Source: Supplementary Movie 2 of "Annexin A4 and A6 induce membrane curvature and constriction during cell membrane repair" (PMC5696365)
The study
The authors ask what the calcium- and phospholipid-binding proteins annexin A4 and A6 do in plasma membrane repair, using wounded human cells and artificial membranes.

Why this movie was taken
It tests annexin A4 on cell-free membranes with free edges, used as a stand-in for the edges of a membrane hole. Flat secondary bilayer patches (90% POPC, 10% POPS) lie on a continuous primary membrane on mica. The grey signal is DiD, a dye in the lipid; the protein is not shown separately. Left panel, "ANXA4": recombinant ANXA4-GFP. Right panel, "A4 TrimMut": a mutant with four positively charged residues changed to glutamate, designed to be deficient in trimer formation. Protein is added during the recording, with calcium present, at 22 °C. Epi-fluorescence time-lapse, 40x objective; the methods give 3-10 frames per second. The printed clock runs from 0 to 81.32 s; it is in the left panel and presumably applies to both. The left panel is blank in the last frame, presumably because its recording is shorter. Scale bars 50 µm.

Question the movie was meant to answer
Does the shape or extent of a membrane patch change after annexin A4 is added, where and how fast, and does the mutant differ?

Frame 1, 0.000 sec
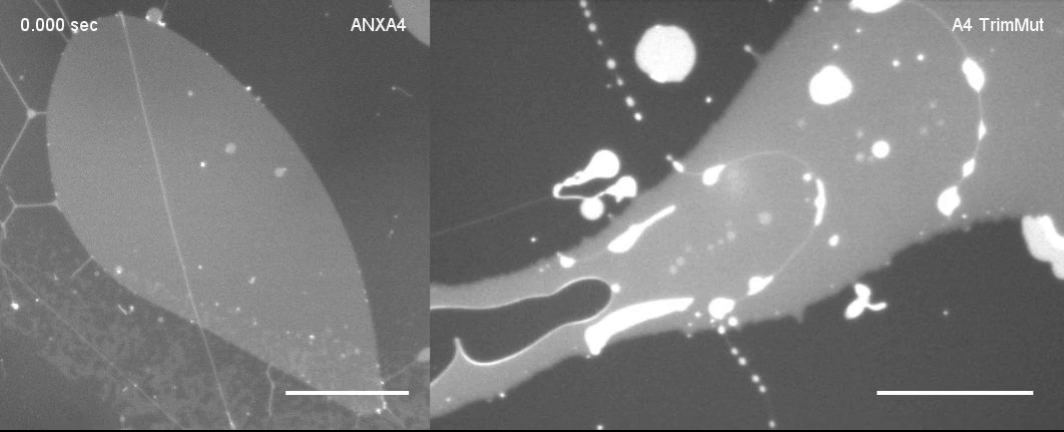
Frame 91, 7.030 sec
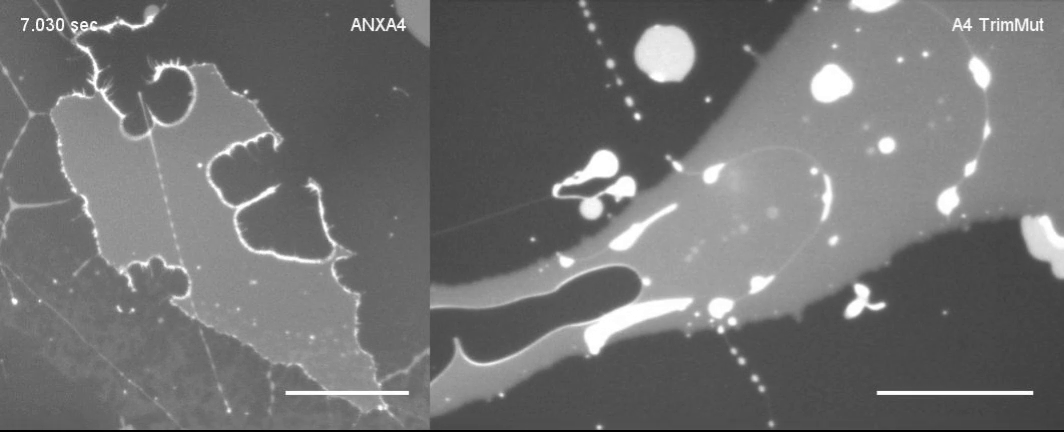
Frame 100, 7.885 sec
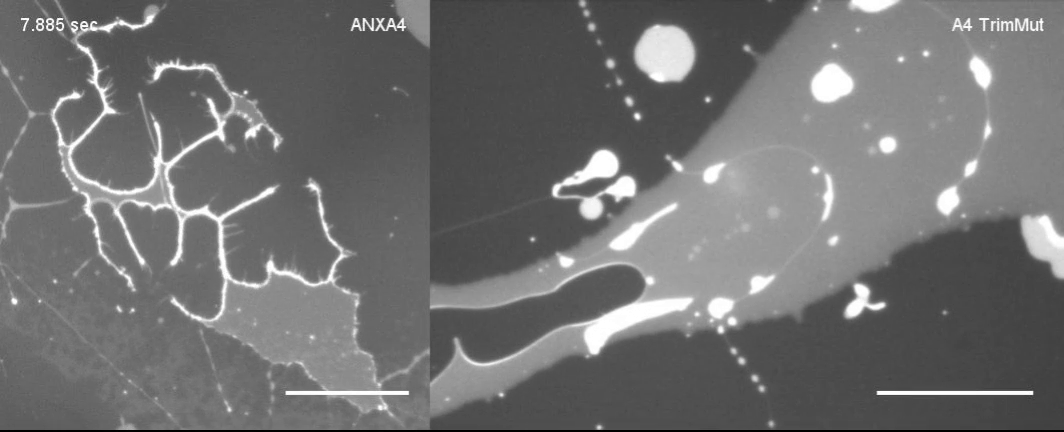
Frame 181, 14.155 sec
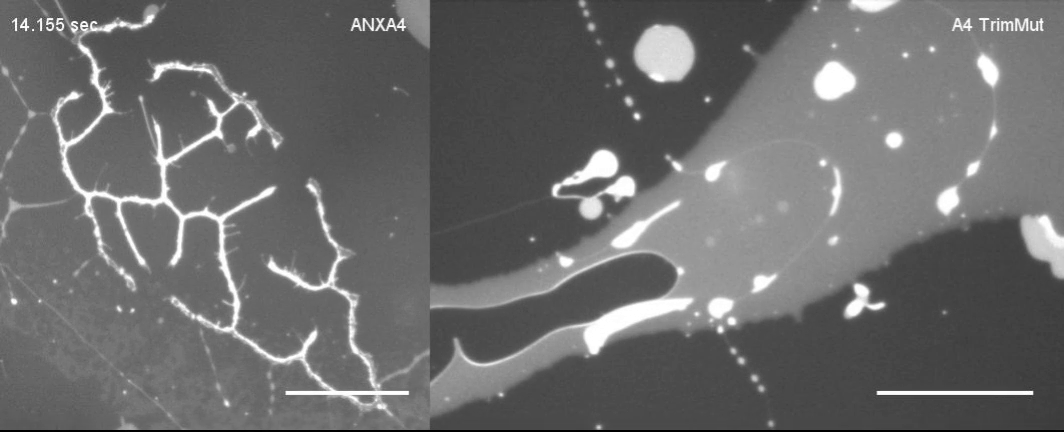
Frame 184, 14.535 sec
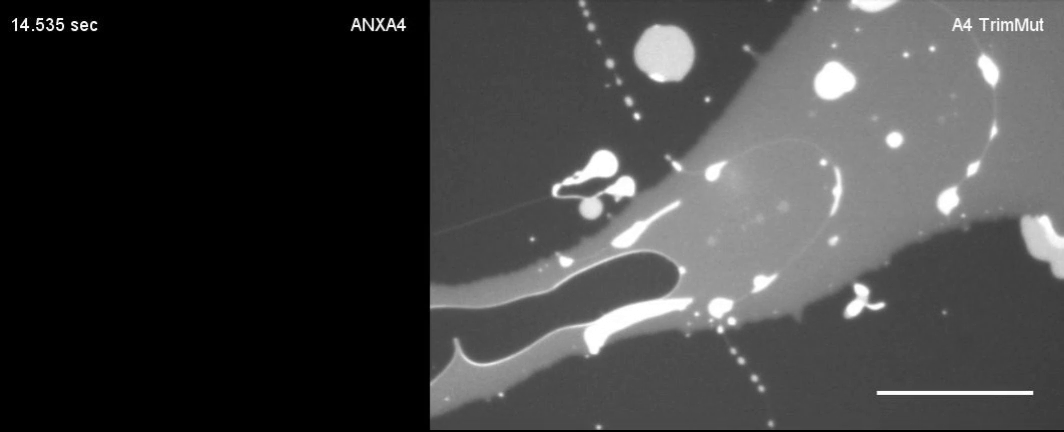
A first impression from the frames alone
Two modes of edge retreat: the wild-type sheet stays still ahead of its fronts, while the mutant's sheet flows away. Seen: in the wild-type close-up, the bright spot and crossing line keep their positions from clock 0 to about 7.0 s, although roughly 40% of the flat sheet has gone. They change only when a front arrives. In the mutant, deposits well ahead of the edge move with it throughout. Inference: wild-type retreat is nearly pure take-up of membrane at the edge, with the flat bilayer stuck in place. Mutant retreat is mostly flow of the whole sheet. The difference would then be in mechanism, not only speed, so comparing front speeds alone mixes two processes. The ratio of spot displacement to edge displacement (near 0 for rolling, near 1 for flow) would be a better readout than area loss.

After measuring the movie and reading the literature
Rolling sheet stays put; mutant-treated sheet partly flows
In one patch given normal annexin A4, four of four spots that clearly went with the membrane stayed still until the roll was close, while in one patch given the trimer mutant eight of twelve trackable deposits slid away from a growing gap, more slowly than the gap's edge; one differently shaped patch of each cannot show that the mutation is the cause.

Annexin A4 makes flat membrane patches vanish from their free edges, which the authors explain by rolling. Rolling predicts that membrane ahead of the roll need not move, like a carpet being rolled up. If an edge retreats because the sheet slides, marks ahead of it must move. The first reader proposed that wild-type protein does the first and the trimer mutant the second.

First, what is missing. There is one patch of each kind, no buffer control and no matched shape, and neither other movie shows this assay. A test by rim brightness failed its wild-type control. Cause is therefore untested.

For the wild type the observation holds on fewer marks than claimed. The crossing line and several spots remain after the sheet has gone, so they lie beneath it. Four spots clearly vanish with the sheet, and four of four moved no more than 1 px while edges came 13-72 px closer. One of them faced an edge about as slow as the mutant's. Against this, earlier wander reached 2-3 px and features outside the patch shifted by up to 4.7 px in differing directions, and a spot may be pinned to the support and later swept up.

In the mutant clip the outer edges and surroundings are fixed for 81 s. Eight of twelve trackable deposits move with the gap, two move slightly and two not at all. The five measured do not keep up with the front: 0.36-0.50 of its speed for three, 0.11 for a bead, 0.55-0.78 for a faint and less secure spot. The front overtakes the bright arc near 57-60 s. So part of the sheet is displaced and part is not; 'mostly flow of the whole sheet' is too strong.

The shapes offer a plain rival. The wild-type patch is closed and rolls from all sides; the mutant sheet runs out of the frame and opens from one channel with pinned outer edges. An unseen reservoir or pull could produce flow whichever protein was added.

The paper calls the mutant tenfold slower rolling that did not follow the rolling kinetics; it does not track the sheet. A later paper with the same assay states that patches can slide, and describes retraction by in-plane withdrawal for annexins A1 and A2. Sliding is thus known. What is left is a measured contrast between two patches, and a caution: area loss adds rolling and sliding. The proposed displacement ratio is sensible, if tracers are shown to sit in the upper bilayer.

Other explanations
1. Geometry and boundaries, not protein (0.45 as main cause). The wild-type patch is small, closed and rolls from all round; the mutant sheet runs out of the frame, has pinned outer edges and one channel-like gap, so lipid can be pushed into or pulled by an unseen region. Against: nothing in these data; untested.
2. Loss of trimers makes rolling too weak, so edges recede partly by flow (0.25). For: the paper says TrimMut did not follow the rolling kinetics. Against: n=1, no matched control.
3. Wild-type spots are pinned to the support and their stillness says nothing about the lipid (0.2). For: two mutant deposits stay still, one about 40 px from a flowing arc, and several wild-type spots are support-bound. Against: 4 clear sheet spots were removed by the front and all were still; a particle could still be pinned and then swept up.
4. Mutant markers are vesicles or folds on or under the sheet, moved by something else (0.1). Against: several move coherently with the gap.
5. Drift, focus or repeated frames (below 0.03). Right field fixed for 81 s. Left field: outside features shifted 1.7-4.7 px in differing directions, small beside edge travel of tens of pixels. Only repeated left frame found is 185, after the panel blanks.

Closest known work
NEAREST: PMC6037701 (opened, passages read; same patch assay). It says the patch 'can also slide on the primary membrane', that lipid signal is conserved in ANXA4/5 rolling, and that with ANXA1/2 edges retract because membrane is drawn into blebs inside the patch. Same: sliding and rolling are both known. Left as new: the measured contrast in sheet motion between one wild-type and one TrimMut patch, and the caution that area loss adds the two. No marker tracking or TrimMut found in the passages read.
PMC9800579 (opened, passages): rolled area and time constants for ANXA4 with crosslinking annexins; no sheet motion in those passages.
PMC7226303 (opened, passages): review of rolling and curvature; no flow measurement in those passages.
PMC9097520 (opened, passages): fluidity of supported membranes; cites bilayer sticking and sliding.
PMC5102442 (abstract only): simulated ruptures in the upper of two bilayers with pinning sites.

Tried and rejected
Crossing line as tracer: rejected, a stub stays after clearing and beads shift along it. Rim-brightness balance: rejected, fails its wild-type control. Hole segmentation failed at early times, so front ratios are quoted only after 28 s; a check's axis front is an independent check and gives 201 px at 33 s and 420 px at 62 s. Ratio 'near 1': rejected. 'About 40% lost by 7.0 s': rejected. Seven wild-type sheet spots: cut to four whose removal is clear. (833,84) was lost; (902,58) and (926,52) stop abruptly late and (980,68) leaves the frame, so no ratios are given for them.

